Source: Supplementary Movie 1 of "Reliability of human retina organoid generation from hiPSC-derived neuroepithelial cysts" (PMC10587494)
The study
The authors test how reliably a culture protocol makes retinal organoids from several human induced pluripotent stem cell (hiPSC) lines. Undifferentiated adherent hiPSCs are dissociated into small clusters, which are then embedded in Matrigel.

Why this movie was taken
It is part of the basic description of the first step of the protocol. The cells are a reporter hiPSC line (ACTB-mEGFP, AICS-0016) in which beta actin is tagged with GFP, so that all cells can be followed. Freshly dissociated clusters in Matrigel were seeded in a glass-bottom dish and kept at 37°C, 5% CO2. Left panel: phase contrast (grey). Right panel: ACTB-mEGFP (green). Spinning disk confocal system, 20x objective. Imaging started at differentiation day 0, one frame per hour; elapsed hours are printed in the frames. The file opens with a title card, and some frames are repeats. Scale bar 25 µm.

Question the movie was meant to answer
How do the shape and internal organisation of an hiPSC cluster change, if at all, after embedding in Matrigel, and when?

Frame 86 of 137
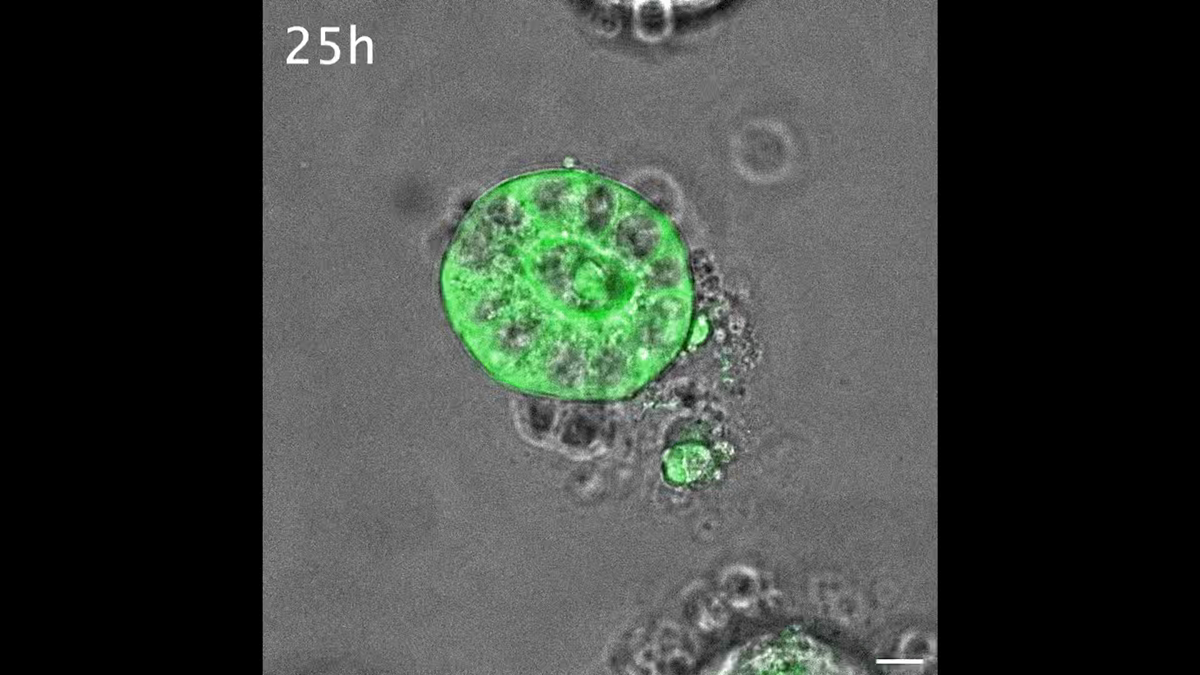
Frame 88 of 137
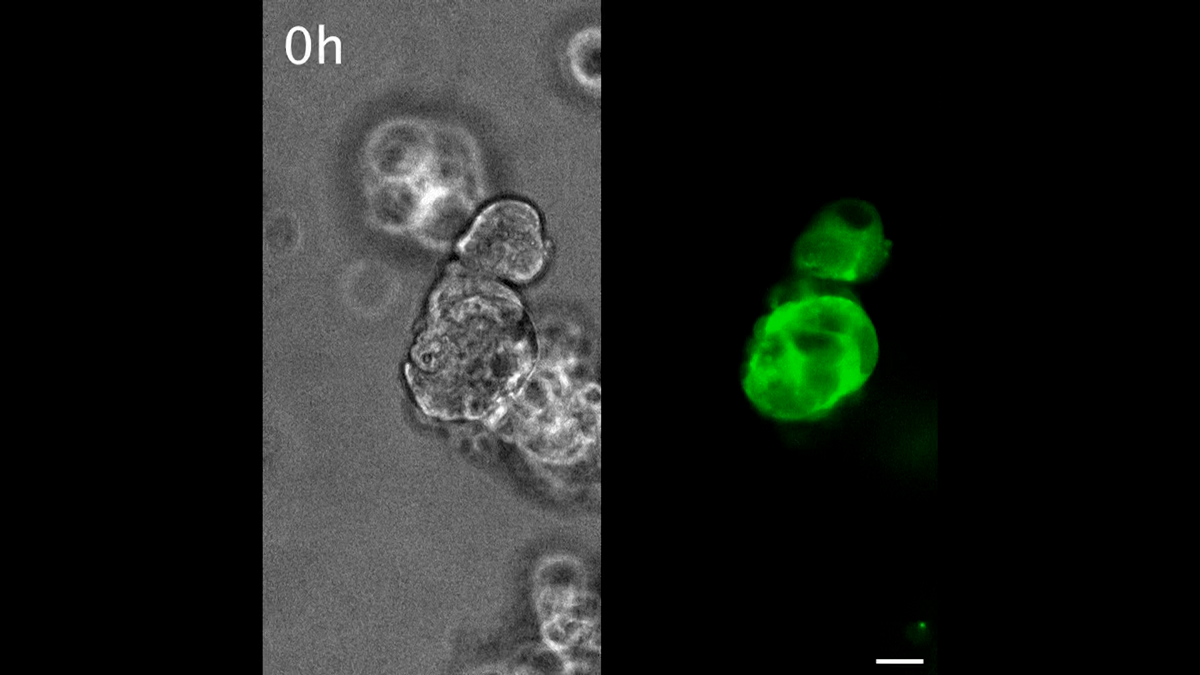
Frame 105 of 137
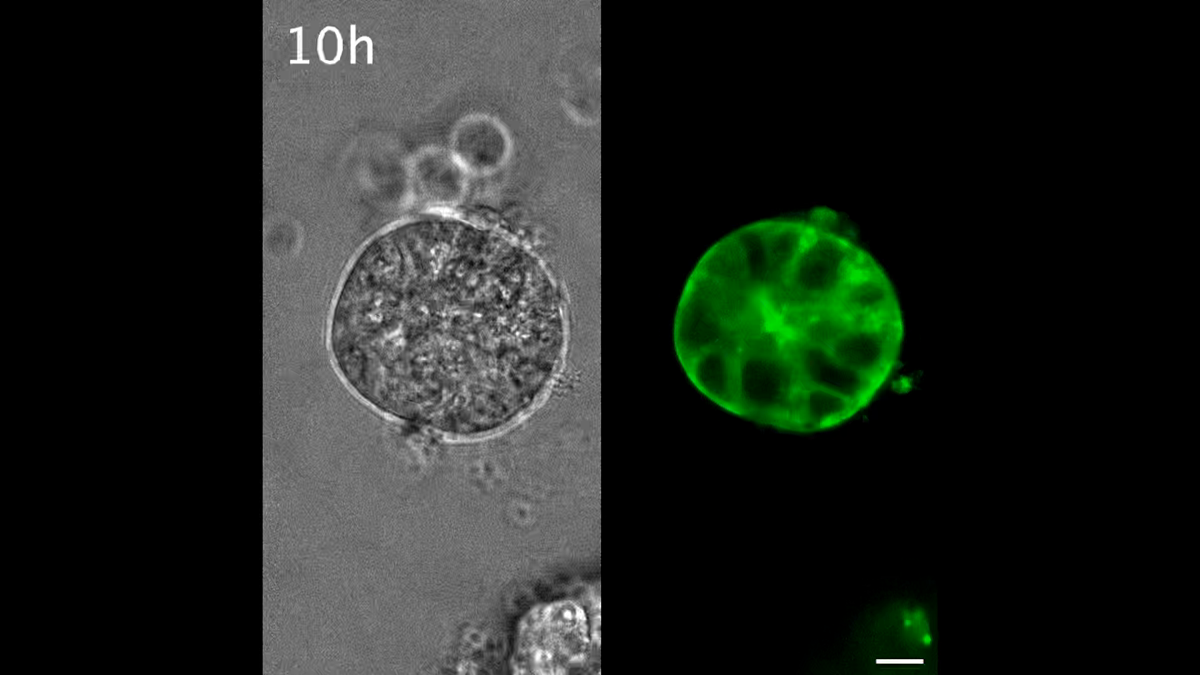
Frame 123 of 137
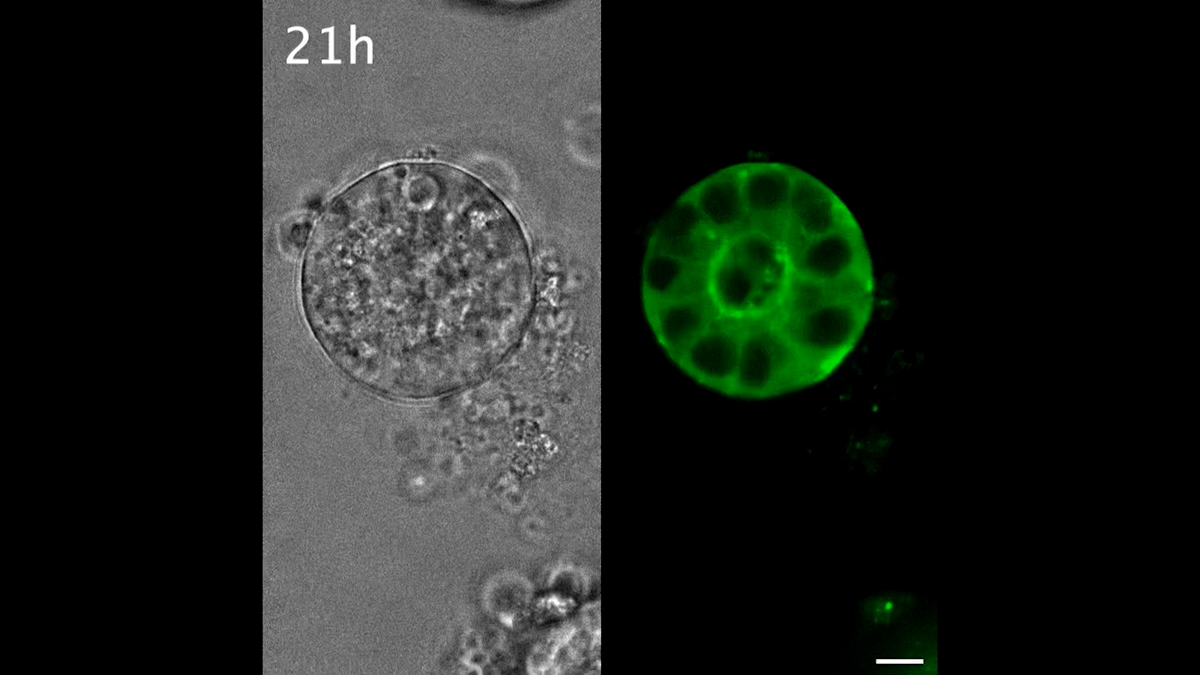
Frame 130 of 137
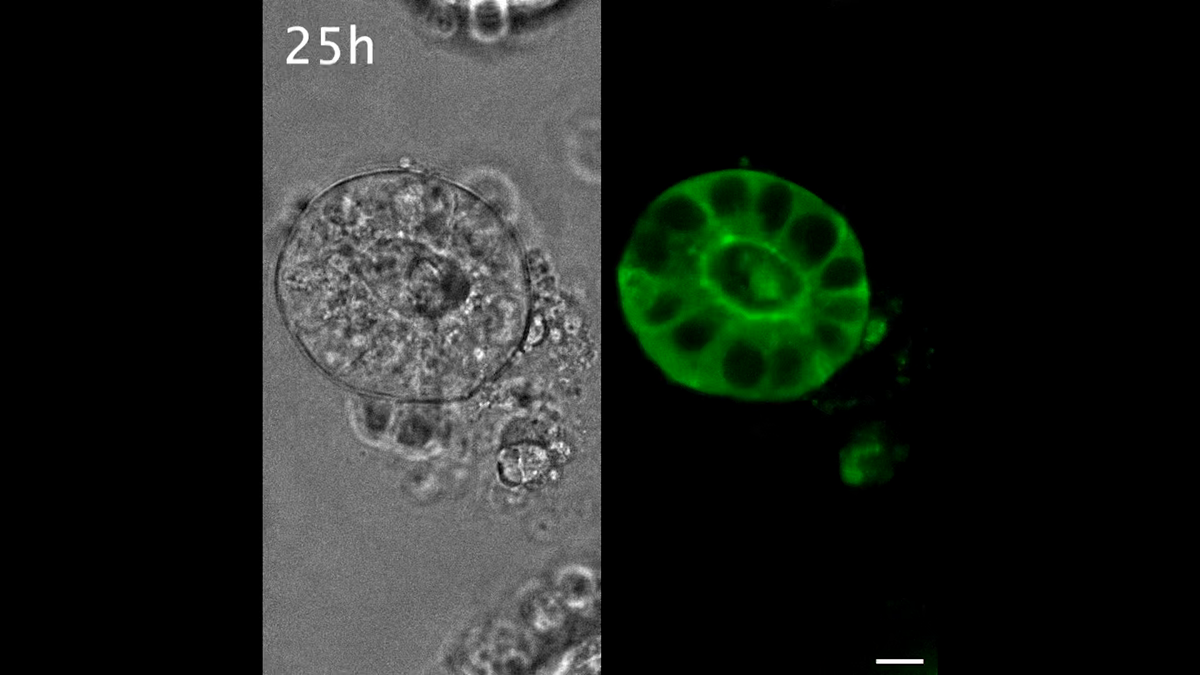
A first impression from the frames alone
Cells and nuclei look about twice too large for hiPSCs if the bar is 25 µm. By the printed bar, many probable nuclei at 21-25 h are roughly 20-30 µm across, and a cyst about 130 µm wide has only about a dozen wall cells in section. That is more than 30 µm of circumference per cell. Free rounded cells early on also look about 25-35 µm wide. hiPSC nuclei and dissociated cells are usually about 10-15 µm. Either the bar or its label is off by about twofold, or these cells are strikingly large (swollen, multinucleate or polyploid), or some dim ovals are not single nuclei. The first is most likely. It would put every micrometre value in my notes in doubt, but not ratios or timing, and it would make this a cyst of few cells.

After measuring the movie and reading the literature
The movie's scale bar is twofold wrong
The cells in this movie look twice too big because its scale bar disagrees about twofold with the bar on the same pictures in the paper's own supplementary figure, and by the figure's bar the nuclei have an ordinary stem-cell size.

What cannot be tested first: the raw pixel size and a DNA stain of these cysts are not available, so which bar is right is inferred.

The first reader noticed that a Matrigel-embedded hiPSC cyst looks about twice too large if the movie's bar is 25 µm. The measurement holds. By the 46 px bar the 25 h cyst is about 143 x 125 µm. Of 31 dark wall regions at 21-25 h, 25 are clean ovals, taken to be nuclei because they lack actin signal. Their median equivalent diameter is 19.8 µm (15.7-25.0), and 25 of 25 exceed 12.55 µm. Only 12 of 25 reach 20 µm by this measure, although 23 of 25 do so in length. With 9-13 wall cells per section the cyst has perhaps 40-70 cells, each then 15,000-26,000 µm³.

The paper itself exposes the problem. Supplementary Figure 2 prints stills of this cyst and of the second movie's TJP1-mEGFP cyst, also labelled 25 µm. Matching cells, debris and cyst edges shows that the figure's 25 µm covers 94 movie pixels where movie 1 draws 46, and 77 where movie 2 draws 37. The ratios are 2.04 and 2.07, with worst-case reading ranges of 1.95-2.14 and 1.95-2.21; a separate check at 25 h gives 2.03. So in 2 of 2 movies the two bars contradict each other. This is seen directly.

That the movie bar is the wrong one is a strong inference. By the figure's scale the median nucleus is 9.7 µm across and a cell 1,800-3,100 µm³. Live hiPS nuclei begin interphase at 518 µm³ and about double, equal to spheres of 10.0-12.6 µm. Twelve of 25 corrected ovals lie in that range, 13 lie below it and none above. The low side is expected from off-centre sections, but it means nuclei alone cannot fix the factor at exactly two. Day-1 cysts of another line stained with DAPI have nuclei of roughly 9-13 µm by Figure 1A's bar (by eye). The movie bar would demand nuclei about 8 times the published starting volume.

So the first reader's preferred explanation is supported: both movie bars probably stand for about 50 µm. Whether one was mislabelled or drawn for another image size is untested. Ratios and timing are untouched; lengths should be about halved. There is no new biology here, only a correction useful to anyone measuring these movies.

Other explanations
1. The cells really are about twofold large (swollen, multinucleate or polyploid). For: the movie bar only. Against: the figure of the same cyst contradicts it; the median nucleus would be about 4,000 µm³, roughly 8 times the published starting volume; 25 of 25 ovals exceed the normal upper diameter, a uniform offset. About 1%.
2. The figure bar is wrong and the movie bar right. For: the movies agree with each other. Against: so do the two figure panels; published nuclear volume and Figure 1A fit the figure scale. About 1-2%. This and rival 1 stand or fall together for cell size.
3. Dark ovals are not single nuclei. For: 6 of 31 wall regions failed the shape cut and some are merged neighbours. Against: the other 25 are regular, mostly one per wall cell; it would not explain the mismatch of bars. No nuclear stain, so nuclear identity is inferred from lack of actin signal. Not needed.
4. Anisotropic stretching of the movie. Against: one similarity transform fits landmarks in both directions. Under 1%. An even resize before the bar was drawn is one possible cause within the best explanation.

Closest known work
Nearest: PMC10587494 (source, opened): Supplementary Figure 2 shows the same cysts with the other scale. What is left as new is only the pointing out of the mismatch.
PMC11230432 (opened): nuclear growth in hiPS cell colonies, starting volume 517.9 ± 54.9 µm³ with about twofold growth. Same cell type, but 2D colonies; fits the figure scale, not the movie scale. That the reporter lines here share its WTC-11 parent is established knowledge, not checked.
PMC9834050 (opened): hiPSC image dataset; no usable absolute volumes in passages returned.
PMC3554725 (opened): Matrigel cyst protocol in hESCs; starting aggregates 50-100 µm, too variable to decide the scale.
PMC4620584 (opened): cavitated hPSC spheroids by 48 h; no size found in passages returned.

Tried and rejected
Power spectra to find native pixel size: smooth fall-off, no usable cutoff; does not settle the scale. Search for raw files or metadata: none available. Automatic nuclei at 0, 7 and 18 h: poorly separated, not used. Ring fit to one dead cell at 18 h: failed, peak at the centre. Panel-edge matching of figure to movie: rejected because the panels are cropped more tightly than the movie. My first draft's jackknife ranges (2.03-2.04, 2.07-2.09) were too narrow because they ignored bar-reading error; replaced in a check. Its count of 11-13 wall nuclei was also too narrow; 9-11 regions were segmented.

